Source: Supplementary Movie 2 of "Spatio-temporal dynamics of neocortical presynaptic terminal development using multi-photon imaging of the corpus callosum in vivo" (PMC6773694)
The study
The authors label presynaptic terminals of corpus callosum axons in living postnatal mice and image them by two-photon microscopy through a cranial window over primary somatosensory cortex, over minutes and over days. AAV1 Cre-GFP is injected into one hemisphere of stop-flox synaptophysin-tdTomato mice at P4; imaging is in the upper layers of the opposite hemisphere.

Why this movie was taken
It belongs to the short-interval time-lapse imaging of terminals, here in an anaesthetised P18 mouse. White is synaptophysin-tdTomato, a presynaptic marker; bright puncta are presynaptic terminals (boutons). Axons and dendrites are not separately labelled. Single panel, cropped. One frame every 30 s, 10 min of data in total, shown at 150x real time. The file opens with a text card, then the sequence plays three times, so the clock (min:sec) restarts. Blue arrows, added by the authors, mark puncta of interest. Scale bar 5 µm.

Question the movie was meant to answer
How do individual callosal presynaptic puncta behave over minutes in the developing cortex?

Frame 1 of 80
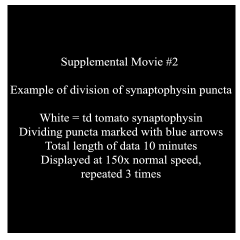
Callosal projection neurons in one somatosensory cortex send axons across the midline to the opposite hemisphere, where they branch in the upper layers and form boutons along their length. Each bouton holds a pool of synaptic vesicles, and synaptophysin, an abundant vesicle membrane protein, carries the tdTomato here, so a punctum reports clustered vesicles rather than the axon itself or a proven synapse. Because Cre was delivered only to the other hemisphere, labelled puncta in the imaged cortex should mostly belong to callosal axons, although AAV1-Cre can also spread to postsynaptic neurons [PMC10504749].

Synapsin holds vesicle clusters together while leaving the vesicles inside them mobile [PMC10593750]. In cultured neurons vesicles also move between boutons: recycling vesicles travel in short, actin-dependent bouts of about 1 µm, while newly made transport packets run on microtubules [PMC7578807]. At P18, shortly after eye opening and during intense synapse formation and pruning, such exchange could help redistribute presynaptic material.

This frame is only the title card, so it says nothing yet about the state of the terminals. It announces the authors' reading, that puncta divide within the 10 minutes. The test will be whether one cluster visibly separates into two that both persist, as opposed to two neighbouring clusters, or a passing transport packet, merely becoming resolvable at two-photon resolution.

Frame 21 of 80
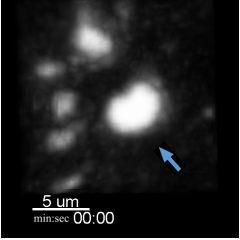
At the start of the recording (clock 00:00), these callosal axons hold their synaptophysin in very unequal clusters. The arrowed one carries by far the strongest signal; it is about 5 µm long at half its brightness and about 6 µm to its outer edge, while its neighbours are dimmer and mostly about 2 µm across. Cortical boutons are typically about a micrometre or less, so the arrowed cluster is probably either an unusually large vesicle accumulation or several boutons lying close together, though saturation and optical blur exaggerate its size.

The cluster already has two lobes, with a notch on one side. It could therefore be a single vesicle pool starting to partition, or two abutting pools, perhaps on different axons, since the axon is not labelled. A later gap would then show separation, but would not alone prove that one terminal divided. The dimmer puncta probably hold fewer labelled vesicles, or lie partly out of focus. This is the baseline, so no movement can be judged yet.

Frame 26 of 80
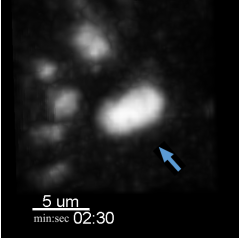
The arrowed vesicle cluster becomes more elongated over these 2.5 minutes but does not divide. It goes from a compact, notched body to a sausage-like one mainly by narrowing: its width falls by about half a micrometre, while its length, about 6 µm to the outer edge, grows by half a micrometre at most. No gap opens in the synaptophysin signal. The notch becomes shallower by 01:30 and only faintly returns at 02:30, which weakens my suggestion that it marked the start of partitioning.

Vesicles may be rearranging along the axon, through actin-dependent transport or loosening of the pool, or two abutting boutons may be shifting relative to each other. Some of the reshaping is probably tissue movement, because the dimmer boutons beside and below it also shift, by up to about 1 µm and, for the lowest one, by well over 1 µm, and change outline.

The cluster also loses peak brightness, but the large bouton above it dims too, so bleaching or a focus change is likelier than vesicle loss. The main neighbouring clusters persist, so there is no clear sign of bouton turnover here.

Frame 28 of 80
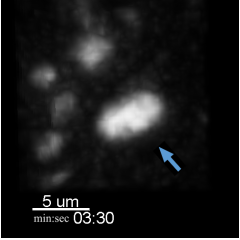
The arrowed cluster still behaves as one continuous pool of synaptophysin and has not divided. It shortens by about half a micrometre at 03:00, then returns to about 6 µm by 03:30, so the elongation I described earlier is not a steady stretch and part of it may be tissue motion.

By 03:30 its signal has become patchier, and a small notch indents its lower edge, while the earlier one on the opposite edge has nearly gone. Vesicles may be regrouping into sub-pools within a large terminal, or the boundary between two abutting boutons may be coming into view at a slightly different focal plane. One frame with a notch cannot tell these apart.

The surrounding boutons shift together by roughly 0.5 to 1 µm, consistent with brain movement, and the bouton above briefly looks forked before rounding up again. The nearest bouton beside the cluster dims more than the others, through vesicle dispersal or, more probably, loss of focus, but it persists.

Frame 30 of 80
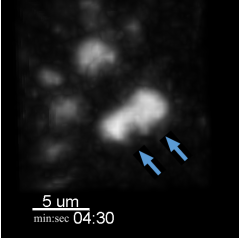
The synaptophysin pool is now partitioning into two linked sub-pools, though it has not divided. The small notch at 03:30 deepens at 04:00 and again at 04:30, so it was not a one-frame flicker. It leaves a compact lobe with the strongest signal and a broader, slightly dimmer one, their centres about 3.5 µm apart. The authors mark two puncta from 04:00, but a continuous bridge of strong signal still joins them.

Overall length barely grows, so the notch is not simply the whole cluster stretching; vesicles may be leaving one side of the middle. In cultured neurons, single vesicles travel at up to about 1 µm per second in short actin-dependent bouts [PMC7578807], so a minute is long enough for vesicles to cross this distance, though that does not show that a large share of a pool would.

Two overlapping boutons becoming resolvable as focus shifts remains possible. The large bouton above also forks at 04:00 and stays notched, a small bouton farther up splits into a doublet at 04:00 and is single again at 04:30, and the lower neighbours dim. A lasting gap would strengthen the case for separation, but could not exclude two boutons from the outset.

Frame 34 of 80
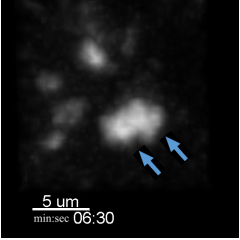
The synaptophysin pool does not complete its partition; instead, the two sub-pools form a broader, shorter cluster. The lower notch shallows at 05:00, deepens at 05:30 to give an arch, and persists through 06:30, but signal always bridges it. A third bulge pushes out opposite the notch at 06:00, then flattens by 06:30, when the cluster measures roughly 5.5 µm, down from about 6.3, and its lobes lie about 2.5 to 3 µm apart. My earlier suggestion that vesicles were leaving the middle was premature, since the middle is now about as strong as the lobes.

The recurring notch suggests a real boundary, either between loosely linked vesicle pools in one terminal or between two abutting boutons. Vesicles may mix across it, since they stay mobile inside synapsin-held clusters [PMC10593750], although tilt or focus drift could also foreshorten the pair.

The neighbours do not change in step. The faintest, lowest bouton fades from view by about 05:30, so it has left the focal plane or field, bleached below detection or dispersed; the next one up brightens at 05:30; and the bouton above narrows markedly from 06:00. These opposite changes argue against bleaching as the only cause and fit either a focal shift or local vesicle redistribution.

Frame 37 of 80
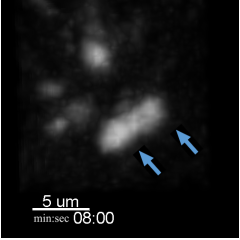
The synaptophysin cluster re-extends along one axis and still does not divide. The bulge opposite the notch subsides by 07:00, a dumbbell forms by 07:30, and by 08:00 the cluster is a rod about 6.5 µm long, up from roughly 5.5, and a fifth to a third narrower. The shortening I described was therefore temporary.

The two lobes, about 2.5 to 3 µm apart at 06:30, are again 3.5 to 4 µm apart at 08:00, and the bridge holds substantial signal even as the notch shallows. The lobes are no longer equal, however: from 07:00 the one nearer the lower neighbours is the stronger, and the far lobe is clearly the dimmer end of the rod. One explanation is a vesicle pool spread along a stretch of axon, with loosely anchored vesicles shifting toward one of two preferred sites. Two adjoining boutons changing tilt would look similar.

The lowest neighbour still in view blurs into the bouton next to it at 07:00, then separates again by 08:00, displaced by over 1 µm, while the bouton farther up shifts slightly the opposite way. Such uneven shifts suggest local tissue or scan distortion, so part of the elongation may not be vesicle movement.

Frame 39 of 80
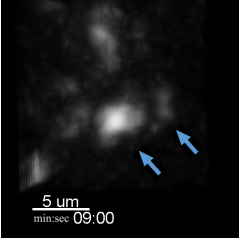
The synaptophysin signal now splits into two unequal clusters, the first real gap in this series. At 08:30 the rod becomes lopsided, with a rounded main lobe and a thin, patchy, dimmer extension to the far lobe. By 09:00 about 1 µm of near-background signal separates the main cluster, its core now brighter and its body roughly 4 µm across, from a faint, narrow punctum whose centre lies a little over 4 µm away. The far side held nearly half of the pair's signal at 08:00; it now holds about a fifth.

If the split is real, vesicles have probably cleared the bridge and much of the far lobe, some perhaps drawing back into the main pool, so this looks less like equal division than one pool keeping most of the material.

A shift of focus or tissue is a strong rival. Over the same minute the bouton above stretches and dims, the lower neighbours fade, and a new signal enters at the distorted image edge. The far lobe may be slipping out of focus, so the gap needs to persist.

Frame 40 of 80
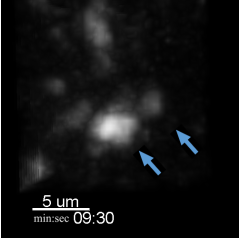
The synaptophysin remains in two unequal clusters at 09:30, so the gap has survived a second frame, though it has narrowed and now carries faint signal. The small cluster has become rounder and slightly stronger, about 2 µm across, and lies a little over 4 µm from the main pool. That is somewhat wider than the 3.5 to 4 µm between the lobes at 08:00, and the recovery argues against the small cluster steadily losing vesicles. It may be a small vesicle pool reforming at its own site on the axon, or a bouton returning to focus.

Its approach toward the main cluster is probably not migration: a dim bouton on the opposite side, at a similar level, shifts about 1 µm the same way, as expected from tissue or scan motion. The main pool keeps a strong core and a dimmer shoulder, so it too is uneven inside.

With the 10 minutes of data ending here, the movie shows late separation of labelled pools; it does not establish that one terminal divided, or that the split lasts.

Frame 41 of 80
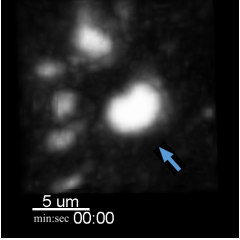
The two vesicle pools have not fused: the clock has returned to 00:00 and the same recording is replaying, so the single large cluster is the starting state again. The useful comparison is between start and end. At the start, two broad, saturated lobes lie roughly 2 to 2.5 µm apart in one body; at 09:30, a main pool and a much weaker one sit about 4 µm apart with only faint signal between them.

A simple division should roughly conserve synaptophysin between the daughters, yet the pair together ends with about half its starting signal or less. That loss is not special to this cluster: the bouton above and the three left-hand neighbours still in view fall to between a third and a half, the background falls by about half, and puncta in the authors' companion recording of consolidating puncta at the same age lose even more over the same time. Bleaching or another imaging loss therefore probably explains most of the overall dimming, with focus shifts causing its unevenness. Some vesicles may also have dispersed along the axon, but saturation at the start prevents a mass balance. Separation of labelled pools is supported; division of one terminal remains unproven.

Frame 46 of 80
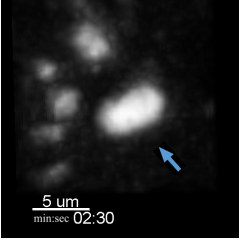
This is a replay of the first 2.5 minutes, so it does not independently confirm the reshaping. The synaptophysin cluster again becomes narrower without dividing, but not steadily. It is already rod-like by 01:00 while its neighbours move little, which leaves room for vesicles redistributing along the axon or two pools tilting. It then shortens at 01:30 and broadens at 02:00, and by 02:30 it is no longer than it was at 01:00. The last step comes with the cluster turning flatter as the two lower boutons shift by up to about 1 µm, so it is probably mostly tissue or scan distortion.

Saturation could hide an internal boundary at first. Once the signal drops at 02:00 to 02:30, the middle remains about as strong as the ends, so no wide gap was being masked, although two closely abutting boutons remain possible.

The nearest bouton beside the cluster holds its signal while the one above dims, so uniform bleaching alone cannot explain the loss; focus change or local vesicle movement must contribute.

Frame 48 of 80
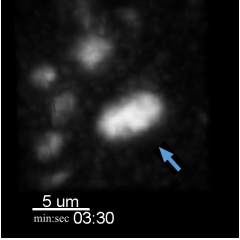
This replay of 02:30 to 03:30 is not new evidence, but it shows that the internal boundary in the vesicle pool appears abruptly. The cluster shortens into a notch-free wedge at 03:00, then returns to about 6 µm by 03:30 with patchier synaptophysin signal and a small notch near the middle of one edge.

Vesicles could begin to sort into sub-pools within 30 s, but the whole cluster and its neighbours have shifted the same way by roughly 0.3 to 1.2 µm over the minute. A dim punctum also comes into view near the field's edge. Tissue motion may therefore have brought a pre-existing boundary between two boutons into focus, a possibility the notch's later persistence does not exclude.

The nearest neighbouring bouton dims in both steps while the one below it does not, so local focus change or vesicle dispersal is likelier than uniform bleaching.

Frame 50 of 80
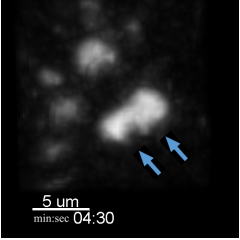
This replay of 03:30 to 04:30 adds no independent event, but it shows how the vesicle pool becomes lopsided. The synaptophysin notch deepens first, leaving two lobes of similar size at 04:00. By 04:30 one lobe has narrowed while the other has broadened and dimmed, yet their centres stay about 3.5 µm apart. That suggests vesicles regrouping around two sites rather than two daughters moving apart. The indentation comes from one edge only, and signal along the other still joins the lobes, so this could equally be a curved stretch of axon or two touching boutons.

The neighbours give a useful comparison. The bouton above forks at 04:00 and by 04:30 remains notched on the same side as the arrowed cluster, while a small bouton farther up appears as two spots less than 1 µm apart at 04:00 and as one at 04:30. Apparent splitting in separate terminals, some of it undone within 30 s, makes shared tissue motion or a focal shift a stronger explanation. The lower neighbour's fading and partial recovery also fit this, although local vesicle movement remains possible.

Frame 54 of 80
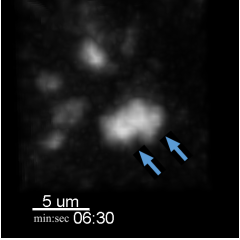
This replay of 04:30 to 06:30 is not an independent event, but it shows the two linked synaptophysin sub-pools changing alignment as well as drawing closer. The lobe nearer the left-hand boutons stays almost in place, while the broader lobe drops by roughly 1 µm, mostly by 05:30, so the pair lies flatter. Around the same time the lower neighbouring bouton shifts by 0.5 to 1 µm the opposite way, and the faintest bouton below it fades out of view by about 05:30. Such converging shifts, with a neighbour lost at the field's edge, suggest local tissue or scan compression or a change of depth, so part of the shortening is probably not vesicle movement.

Compression does not easily explain the bulge that peaks at 06:00 and then softens. Vesicles may briefly gather there, or a different depth of the terminal may come into focus. The bouton above shrinks to a narrow core by 06:30, which fits refocusing, though local vesicle dispersal remains possible. The notch persists throughout, supporting a real internal boundary without showing whether one terminal or two lie across it.

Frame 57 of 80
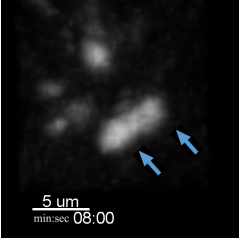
Seen again from 06:30 to 08:00, which adds no independent event, the synaptophysin cluster becomes more linear while its two sub-pools stay joined and grow unequal. The bulge has gone by 07:00, as the lobe nearer the lower neighbours briefly strengthens and the far lobe weakens; the far lobe stays the dimmer one through 08:00. Vesicles may have shifted toward the near lobe, or refocusing may favour it. The pool narrows to a dumbbell at 07:30, but the notch has partly filled by 08:00, so the rod is not a steady approach to division.

The cluster's length grows gradually from about 5.5 to 6.5 µm, whereas the lower neighbouring bouton makes most of its roughly 1.5 µm shift by 07:00. The cluster's lower end also moves opposite to that neighbour. Uniform tissue or scan stretch therefore explains the elongation less well than I implied, leaving room for vesicles spreading along an axon, although depth-dependent motion or two tilting boutons could do the same.

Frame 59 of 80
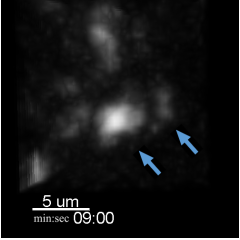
This replay of 08:00 to 09:00 adds no independent split, but it shows the synaptophysin pool separating in two steps. By 08:30 the far lobe and bridge have lost roughly half of their signal, the main lobe has rounded up and broadened, and the centres are about 4.5 µm apart, up from about 3.7. By 09:00 the gap opens without the centres moving farther apart, so the final break comes from further signal loss rather than from two halves travelling apart.

The first step fits vesicles leaving the bridge for the main pool: the pair's total signal falls by only about 4% while the main side gains. The second step does not. The core of the main pool brightens at 09:00, but its total signal does not rise as the far side loses another third, so the pool has become more compact or better focused rather than fuller. A dimmer shoulder on the facing side may be drawn-in bridge material. The brightening cannot be bleaching.

Focus or tissue motion deserves more weight. The edge signal already appears by 08:30, the bouton above disperses then re-forms as an elongated, dimmer pair, and the left-hand neighbours shift over 1 µm toward a cluster that moves little sideways. A depth-dependent tilt could separate two adjoining boutons this abruptly.

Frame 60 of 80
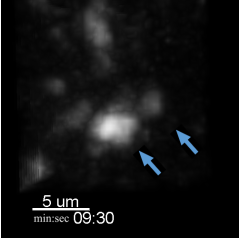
This replay of 09:00 to 09:30 adds no independent event, but it shows two separate vesicle pools being reshaped while their spacing barely changes. The small punctum moves about 1 µm toward the main pool, whose core moves roughly 0.7 µm in a partly shared direction, so their centres stay just over 4 µm apart. A dim bouton on the far side shifts the same way by about 1.2 µm, which fits tissue or scan motion rather than migration along an axon.

The small pool fills out from a thin strip to a rounder punctum, and the main pool's shoulder brightens too. Vesicles may be reclustering at both sites, but simple transfer between them would not strengthen both. A focal shift fits better: the lower part of the bouton above fades and two left-hand neighbours blur into one. My suggestion that the shoulder was drawn-in bridge material is therefore weaker. Stable spacing favours two anchored pools, on one axon or two.

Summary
Callosal neurons in one somatosensory cortex send axons to the opposite hemisphere, where their boutons store synaptic vesicles. Synaptophysin-tdTomato reports those vesicle pools, not the axon or a proven synapse. In other work, synapsin holds such pools together while vesicles inside stay mobile [PMC10593750], and vesicles also move between boutons in short actin-dependent bouts [PMC7578807].

Here the arrowed pool was one bright, two-lobed body, about 6 µm to its outer edge at 00:00. It narrowed without much lengthening by 02:30 and formed two linked lobes about 3.5 µm apart at 04:00–04:30. It then became more compact, about 5.5 µm by 06:30, and extended into a rod of about 6.5 µm by 08:00, with the far lobe already the weaker end. At 08:30 the bridge and far lobe lost about half their signal, and a gap appeared at 09:00. At 09:30 a main pool and a punctum with about a fifth of the pair's signal lay about 4 µm apart, with faint signal between them. Neighbouring boutons also shifted and changed outline, and the faintest one faded from view by 05:30. The pair, the other boutons and the background all lost about half of their signal or more, so bleaching or another imaging loss, tissue motion and focus drift probably contributed. The later cycles replay this single event.

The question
The movie answers partly. Callosal puncta can change shape, internal distribution and apparent number within minutes: one continuous signal (00:00, frame 41) becomes a linked pair (04:30, frames 30 and 50), then two unequal puncta (09:00–09:30, frames 39–40 and 59–60). The change is not steady: between 05:00 and 08:00 the lobes stay joined, draw closer and move apart again. Most neighbours can be followed, although they shift and fade.

Separation of labelled pools is visible; division of one terminal is not proven. Two boutons may have been present from the start, the axon is unlabelled, neighbours changed simultaneously, and the gap spans only the last two frames. One event cannot show how common this is. For comparison, in cultured basket-cell axons about 93% of synaptophysin puncta were stable for an hour, and a few split, vanished or reappeared [PMC3512030].

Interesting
First, the spacing of the two lobes is not fixed. It is about 3.5 µm at 04:00–04:30, 2.5 to 3 µm around 06:30–07:30, 3.5 to 4 µm at 08:00 and a little over 4 µm after the split. This could mean vesicles shifting between two loosely held sites, or two boutons changing tilt. Confidence is moderate for the spacing, low for its cause. Labelling the axon and an active-zone protein such as Bassoon, then photoactivating vesicles in one lobe, would test it.

Second, the final puncta are very unequal, so any separation may leave most vesicles at one site. From 08:00 to 08:30 the pair's total signal is nearly unchanged while the main side gains, as transfer would predict; by 09:00 the far side loses more without the main pool gaining. Confidence is low, because focus and the joined signal prevent a clean mass balance. Unsaturated z-stacks with a stable second fluorophore in the axon, followed for hours, would show whether the small pool persists and gains a postsynaptic partner.

Third, other boutons also seem to split. The large one above forks near 04:00, narrows by 06:30 and is elongated by 09:30, and a small one farther up is double at 04:00 and single 30 s later. Several terminals may be remodelling together, perhaps with network activity, but shared motion is likelier. Motion-corrected volumes with a structural reference and calcium imaging would separate these.

